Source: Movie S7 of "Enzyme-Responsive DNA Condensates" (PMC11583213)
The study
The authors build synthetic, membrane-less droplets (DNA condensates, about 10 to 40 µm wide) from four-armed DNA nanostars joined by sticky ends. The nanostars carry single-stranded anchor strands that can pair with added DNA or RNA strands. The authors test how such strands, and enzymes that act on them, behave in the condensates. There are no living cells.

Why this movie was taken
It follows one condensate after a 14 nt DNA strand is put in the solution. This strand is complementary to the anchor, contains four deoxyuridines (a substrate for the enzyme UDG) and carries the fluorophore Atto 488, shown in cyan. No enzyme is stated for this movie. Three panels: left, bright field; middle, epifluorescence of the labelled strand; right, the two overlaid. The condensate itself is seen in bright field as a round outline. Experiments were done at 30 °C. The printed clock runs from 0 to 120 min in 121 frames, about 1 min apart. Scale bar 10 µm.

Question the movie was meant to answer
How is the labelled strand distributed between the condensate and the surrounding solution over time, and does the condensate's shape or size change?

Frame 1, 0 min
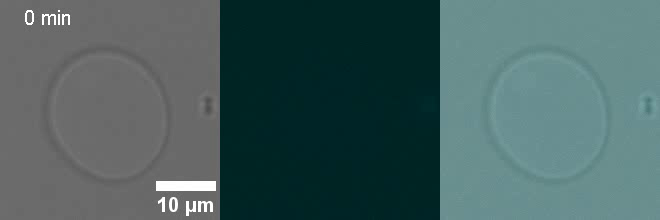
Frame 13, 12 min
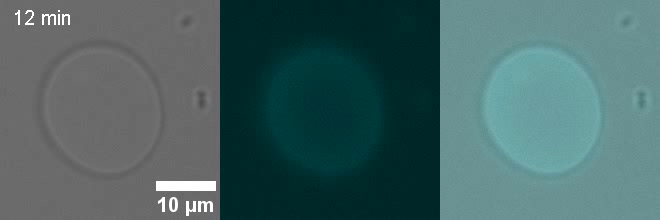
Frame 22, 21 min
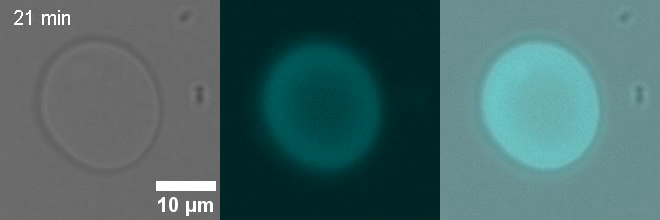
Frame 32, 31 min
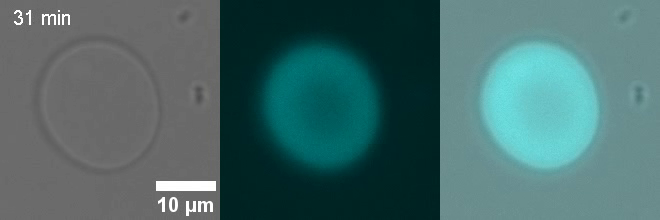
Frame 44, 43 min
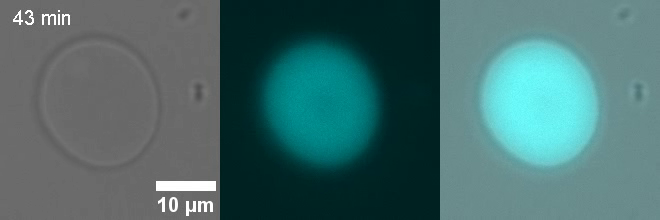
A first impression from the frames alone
Loading looks two-stage: a broad shell brightens almost in place, then its inner edge closes on the centre. Seen: at 12-13 min the labelled shell is already several micrometres wide with a soft inner edge. From about 13 to 27 min the shell brightens strongly, while the dim core shrinks much less. The core then contracts clearly from about 31 to 43 min and is gone by about 46 min. Inference: a sharp front that fills each anchor layer before moving on should start as a thin bright rim and widen. Here strand seems to penetrate several micrometres before the outer anchors are full, so finite-rate capture, hopping or mobile nanostars may set an early penetration depth, with saturation producing the later closing front. This qualifies the layer-by-layer reading in the notes. Widefield blur and light from the shell above and below the focal plane could also widen a thin shell.

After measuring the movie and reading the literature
DNA strand fills droplets behind a blurred front
In one DNA droplet a labelled strand seems to travel one to two micrometres inward before it is captured, so the rim fills gradually behind a blurred front; the apparent two stages are one continuous process seen through a widefield microscope.

First, what is missing: no confocal section, measured point spread function or anchor-density series exists for this loading, so the mechanism is inferred from fits to one main condensate and three others.

Seen: the strand enters a droplet whose outline stays constant. From 10 to 24 min the normalised radial profiles nearly coincide, with the centre at 0.65-0.68 of the peak, while the peak brightens several-fold. The dim core then closes by 46 min. Supply starts late: background rises for about 8 min, then falls.

That look proves little. Even a perfectly sharp front in widefield should hold centre/peak at 0.44-0.49 until half the strand is bound. Nor are there two stages underneath: total signal and fitted front midpoint move smoothly.

The informative evidence is quantitative. With blur calibrated on the final uniform droplet, a sharp front predicts a limb 81% full at 20 min and 96% at 27 min; 67% and 84% are measured. Early profiles instead match an exponential decay over 1.7-2.1 um with rising rim occupancy. One irreversible-capture model with length 1.25-1.35 um fits 8-50 min to 2% of peak; near-sharp versions miss by 8-11% and fast reversible binding by at least 6.3%. All eight sectors give the same width, and synthetic sharp fronts are recovered as sharp unless focus shifts by 2-4 um, which fits worse and with a growing width. Freed optics help the sharp front but spoil the final image.

Broad fronts are preferred in 3 of 3 other movies, with coarse best lengths of 1.2-2.0 um. Against this, a constant early length appears only in the main movie, fits to S1 and S3 are moderate (4-6%), the lengths do not follow strand size, and 14 nt RNA barely shows a rim. The shell-then-closing core is clear in 2 of 3.

Finite-rate capture is the best explanation (0.6). Mobile nanostars conflict with the paper's report of solid condensates. Free hopping is not needed for the main movie.

The source calls loading an inward-propagating front and maps it for three condensates, without discussing width in the passages read. The group's 2022 paper already fitted diffusion plus finite binding rate and named reaction-rate blurring, with rate constants of 1e4-1e5 per M per s. My estimate, about 1e4, assumes 200 nM free strand at the rim. This is a modest new case of a known mechanism, useful mainly as a caution against reading these movies layer by layer.

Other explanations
(1) Sharp front widened by widefield light or focus change, 0.25. For: even a calibrated sharp front keeps centre/peak at 0.44-0.49 while uptake goes from 4% to 49%, so brightening in place is not diagnostic; freed optics bring it to 0.59-0.78; a 4 um defocus gives apparent widths of 1.5-2.5 um. Against: freed optics misses the final image (3.9% against 0.3% for a broad front) and 12 min (5.6% against 2.2%); a vertical core shift still leaves 3.0% and 6.0%. The defocus artefact fits badly (6-7%; 3-4% at 2 um) and its width grows, whereas S7 fits at 1-2% with width near 1.2-1.4 um from 12 to 35 min and a constant bright-field outline. Limb fill for a sharp front at matched uptake should be 40, 54, 81, 96% at 12, 14, 20, 27 min; measured 31, 42, 67, 84%.
(2) Fast reversible binding or hopping as main cause, 0.07. Finer scan in S7: best 6.3% rms against 2.1%. Not scanned in S1, S3, S4, where the growing early length is more diffusion-like; slow unbinding untested.
(3) Mobile nanostars, under 0.03. The paper reports static patterns in a solid phase (Fig. 4 caption; Fig. S11 caption); I did not measure mobility.
(4) Delayed supply or mixing, contributory, 0.8. Background rises for 8 min, fitted supply to about 11 min. It explains the lag; near-sharp models with free supply still failed.
(5) Uneven loading in the plane: core offset 0.3-0.6 um, but the width persists in 8 of 8 sectors.

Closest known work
PMC9523701 (Leathers 2022; opened; the source's reference S1) is nearest. Related DNA condensates, confocal, strands (16 or 40 nt alone) entering from outside, fitted with diffusion, finite k_on and entry rate. It names blurring of the propagating front by finite reaction rates, finds k_on 1e4-1e5 per M per s and D 1-4e-7 cm2/s for 16 nt, and lists mixing, refraction and chamber-bottom contact as causes of misfit. Same mechanism; differs in amphiphilic nanostructures, confocal imaging and strand excess. What is left as new: only an estimated capture length in the sticky-end condensates, and the caution that brightening in place is a widefield effect.
PMC12373509 (Ballistic diffusion fronts, 2025; passages read): ultrasharp linear front with swelling in arrested ssDNA condensates; its equal-diffusivity model gives blurry Fickian fronts. Here there is no swelling and the front appears broad.
PMC11583213 (source; passages read).
Searches in checks gave nothing closer.

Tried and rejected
Sharp front with fixed optics; with free optics and haze; with vertically shifted core; local-equilibrium (Langmuir) binding in S7; capture lengths 0.2-3.5 um in S7 and 0.3-5.5 um in the others; sector smearing. Frame repeats, clipping, outline change and drift do not explain it. One joint fit returned no output and was redone.
Results against my reading: constant early length in 1 of 4 condensates only; no ordering of length with strand size; moderate fits in S1 and S3; defocus can mimic width, though with poor fit. Gaps: optics inferred from the same movies, compressed display data, no confocal loading section, no anchor-density series, SI of PMC9523701 not available.

